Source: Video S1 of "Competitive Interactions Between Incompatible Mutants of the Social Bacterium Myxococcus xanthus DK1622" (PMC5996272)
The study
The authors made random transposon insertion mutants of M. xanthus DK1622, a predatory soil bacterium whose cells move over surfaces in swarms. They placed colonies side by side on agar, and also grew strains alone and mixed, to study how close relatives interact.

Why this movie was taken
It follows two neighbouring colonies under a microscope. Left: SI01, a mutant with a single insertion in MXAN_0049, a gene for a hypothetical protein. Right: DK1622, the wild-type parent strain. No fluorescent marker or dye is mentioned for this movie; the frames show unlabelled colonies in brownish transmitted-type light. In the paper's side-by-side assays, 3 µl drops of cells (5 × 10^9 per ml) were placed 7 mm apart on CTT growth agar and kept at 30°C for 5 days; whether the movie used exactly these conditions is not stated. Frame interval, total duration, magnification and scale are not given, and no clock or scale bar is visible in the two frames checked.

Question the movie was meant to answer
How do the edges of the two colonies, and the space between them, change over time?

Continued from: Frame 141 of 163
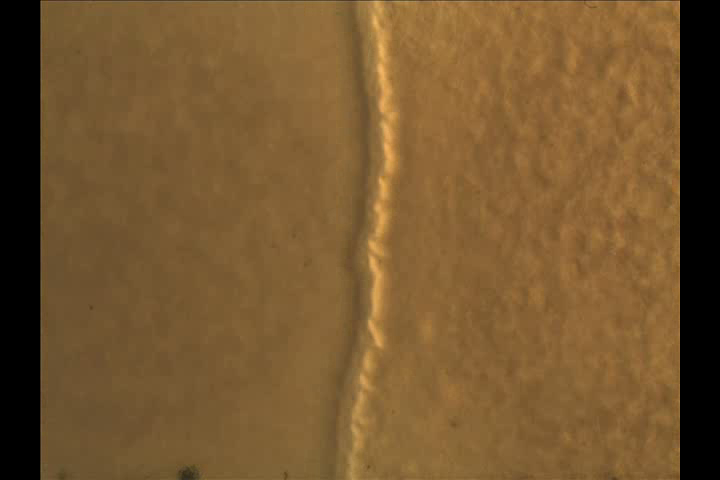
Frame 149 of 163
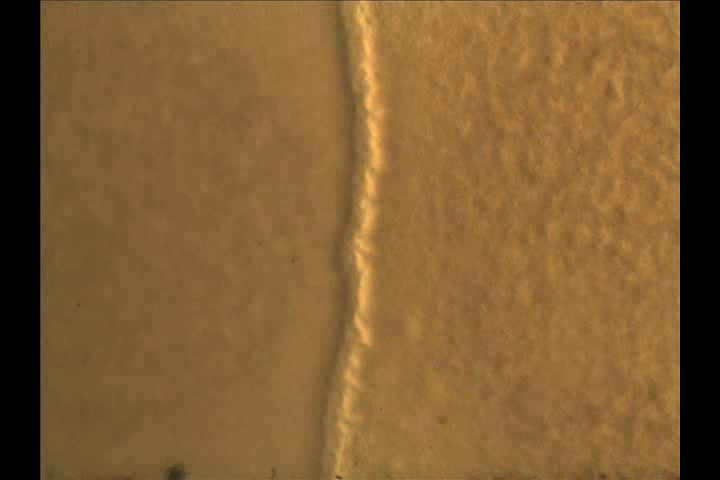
The two swarms keep their boundary, and the relief along it has stopped growing. Across one step between still pictures, DK1622's rim keeps its main knobs and kinks, and they shift with the fixed specks to within a small margin, so neither strain has clearly gained ground. The rim also keeps nearly the same contrast relative to its surroundings, even though the field brightens and specks regain the sharpness they had before the rim's last big gain. That gain was therefore mostly real relief and not a passing effect of focus. Cells may still move within these groups, but they do not visibly flow along or through the seam.

The rim broadens very slightly toward SI01, mainly along its upper stretch. DK1622 cells may be adding to the pile at the contact line, but the change is close to the limit of measurement.

DK1622's interior looks grainier only because the light is brighter; relative to brightness its relief is unchanged. The lasting seam still fits restricted mixing, and no widening clear zone reveals killing by either strain.

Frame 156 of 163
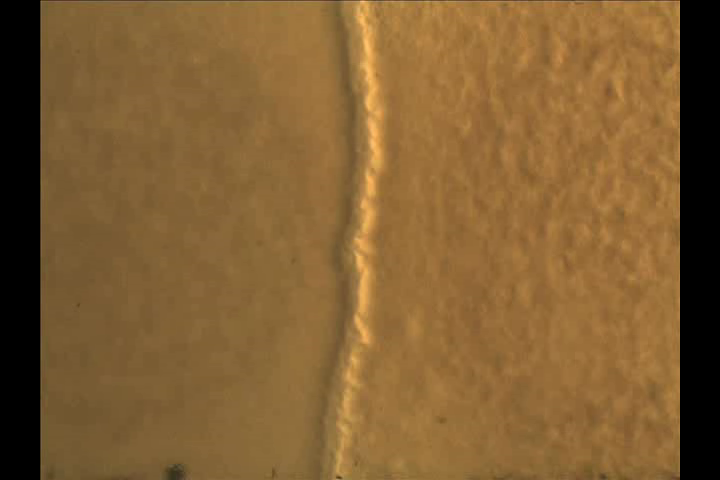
The joined swarms did not change; the same picture is held throughout, so no time passes and the steady seam adds no evidence for restricted mixing. Any flicker in the grain is compression.

The view shows the mature junction clearly. DK1622's rim is a continuous line of knobs and kinks beside a narrow dark band on the SI01 side. A smoother zone lies behind the rim, coarse bumps lie deeper in DK1622, and SI01's sheet is smooth. This arrangement fits cell groups packed at a line that neither strain crosses in bulk. Whether cells in the rim are alive, and which strain they belong to, cannot be read from unlabelled relief.

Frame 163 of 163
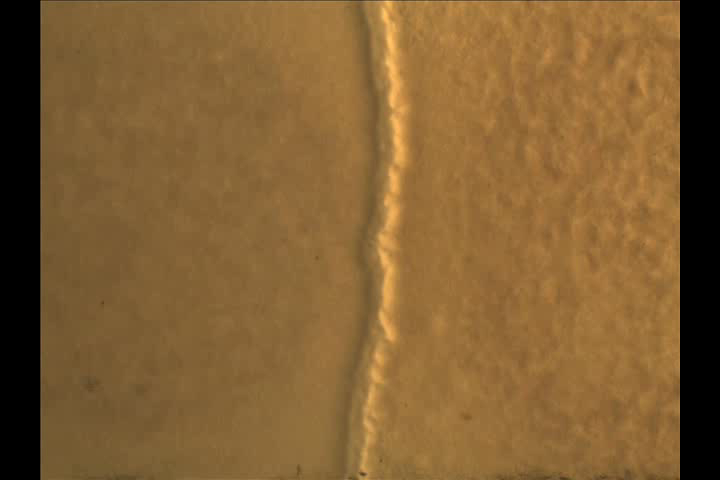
The two swarms end the movie joined but still separate, divided by a stable seam instead of a blended layer. In one early step the whole field shifts, but the seam's bends and knobs move by the same amount as the fixed specks, so neither SI01 nor DK1622 gains ground. The rim has the same contrast as before, so its relief has levelled off. The cell groups packed along it keep their arrangement and the dark band beside SI01 persists.

Two faint, blurred spots appear in SI01 with the field shift, while a darker one near its lower edge disappears. That abrupt exchange suits out-of-focus debris better than aggregates.

Overall, the fronts closed the gap without visible inhibition at a distance, and the boundary became evident only after contact. In other work, SI01's disrupted gene encodes the immunity protein for the MXAN_0050 nuclease [PMC12077131]; DK1622 and a MXAN_0049 deletion mutant form a boundary lined with damaged cells, DK1622 forms none with itself, and none forms when the wild type lacks its type VI secretion genes [PMC6627406]. The likeliest reading is therefore that DK1622 poisons unprotected SI01 cells on contact, keeping the layers apart. The movie itself shows only the lasting separation; killing would need cell-level labels or viability counts.

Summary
*M. xanthus* swarms spread when pili and gliding motors move reversing cells outward while growth adds cells behind. The movie is a sequence of 22 still pictures, each held for six to eight frames, so order is known but elapsed time and rates are not. From frame 1 to 21, both swarms expanded into bare agar behind thin, fine-grained sheets, gaining comparable ground. The sheets probably met around frame 29. DK1622's coarser relief then pushed farther into the strip (37–43), and by frame 51 the whole strip was covered and SI01's dense edge had advanced to a line close to where the sheets first met. From frame 59 to 96 the layers smoothed, probably as cells filled the hollows between small groups, and SI01's edge straightened as the wedges filled. At frame 97 a distinct seam marked that edge, with a dark band beside SI01 and a bright rim on the DK1622 side. The rim's contrast relative to its surroundings rose nearly fourfold by frame 141, then levelled off through frame 163, while the seam stayed within a few per cent of the starting gap of its original line. Focus changes may account for part of single steps, but not for the lasting rise. Cells probably packed along the contact line instead of passing through it.

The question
The movie answers the question clearly for the colony edges, but only partly for the cells. Both edges advanced, and the space between them narrowed (frames 1–21), was bridged by thin sheets (29–43), then filled completely (51). Instead of blending, the swarms kept an edge on a fixed line (51–96) that became a lasting seam (97–163). Neither visibly stopped the other at a distance, and neither gained ground at the bulges after the line was set. This supports restricted mixing. It does not show whether cells die or whose cells built the seam. Other work supplies the likely cause: MXAN_0049 is the immunity protein for the nuclease toxin MXAN_0050 [PMC12077131]. A boundary with damaged cells forms between DK1622 and a MXAN_0049 deletion mutant, but not between identical strains or when DK1622 lacks its type VI secretion genes [PMC6627406]. DK1622 therefore probably poisons unprotected SI01 cells on contact.

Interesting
1. The line was fixed by frame 51, but raised relief appeared only at 97 and then grew to a plateau (141–163). Exclusion may act early, while piling or accumulated damaged cells takes longer to build a ridge. Confidence is moderate, because focus varied and time is missing. Fixed-focus, time-stamped imaging with two fluorescent strains, a death stain and a DK1622 strain lacking type VI secretion would test this.

2. The seam lies close to where the thin sheets met, with DK1622 having crossed about three fifths of the starting gap and SI01 two fifths (compare frames 1, 28 and 97), and it does not drift far into SI01 although SI01 is expected to be the victim. Killing may be confined to a few cell rows, with dead cells or packed groups blocking further contact. Confidence is moderate for the position, low for the cause. Tests: label each strain, vary starting distance and density, and measure each swarm's spreading alone.

3. DK1622's layer is smoother beside the seam and bumpier farther back, whereas SI01 is smooth throughout (frames 127 and 163). The smoother zone may be younger growth, or cells there may align differently near SI01. Confidence is low, since focus changes relief. Surface-height mapping and single-cell tracking, against a DK1622–DK1622 control, would separate these.

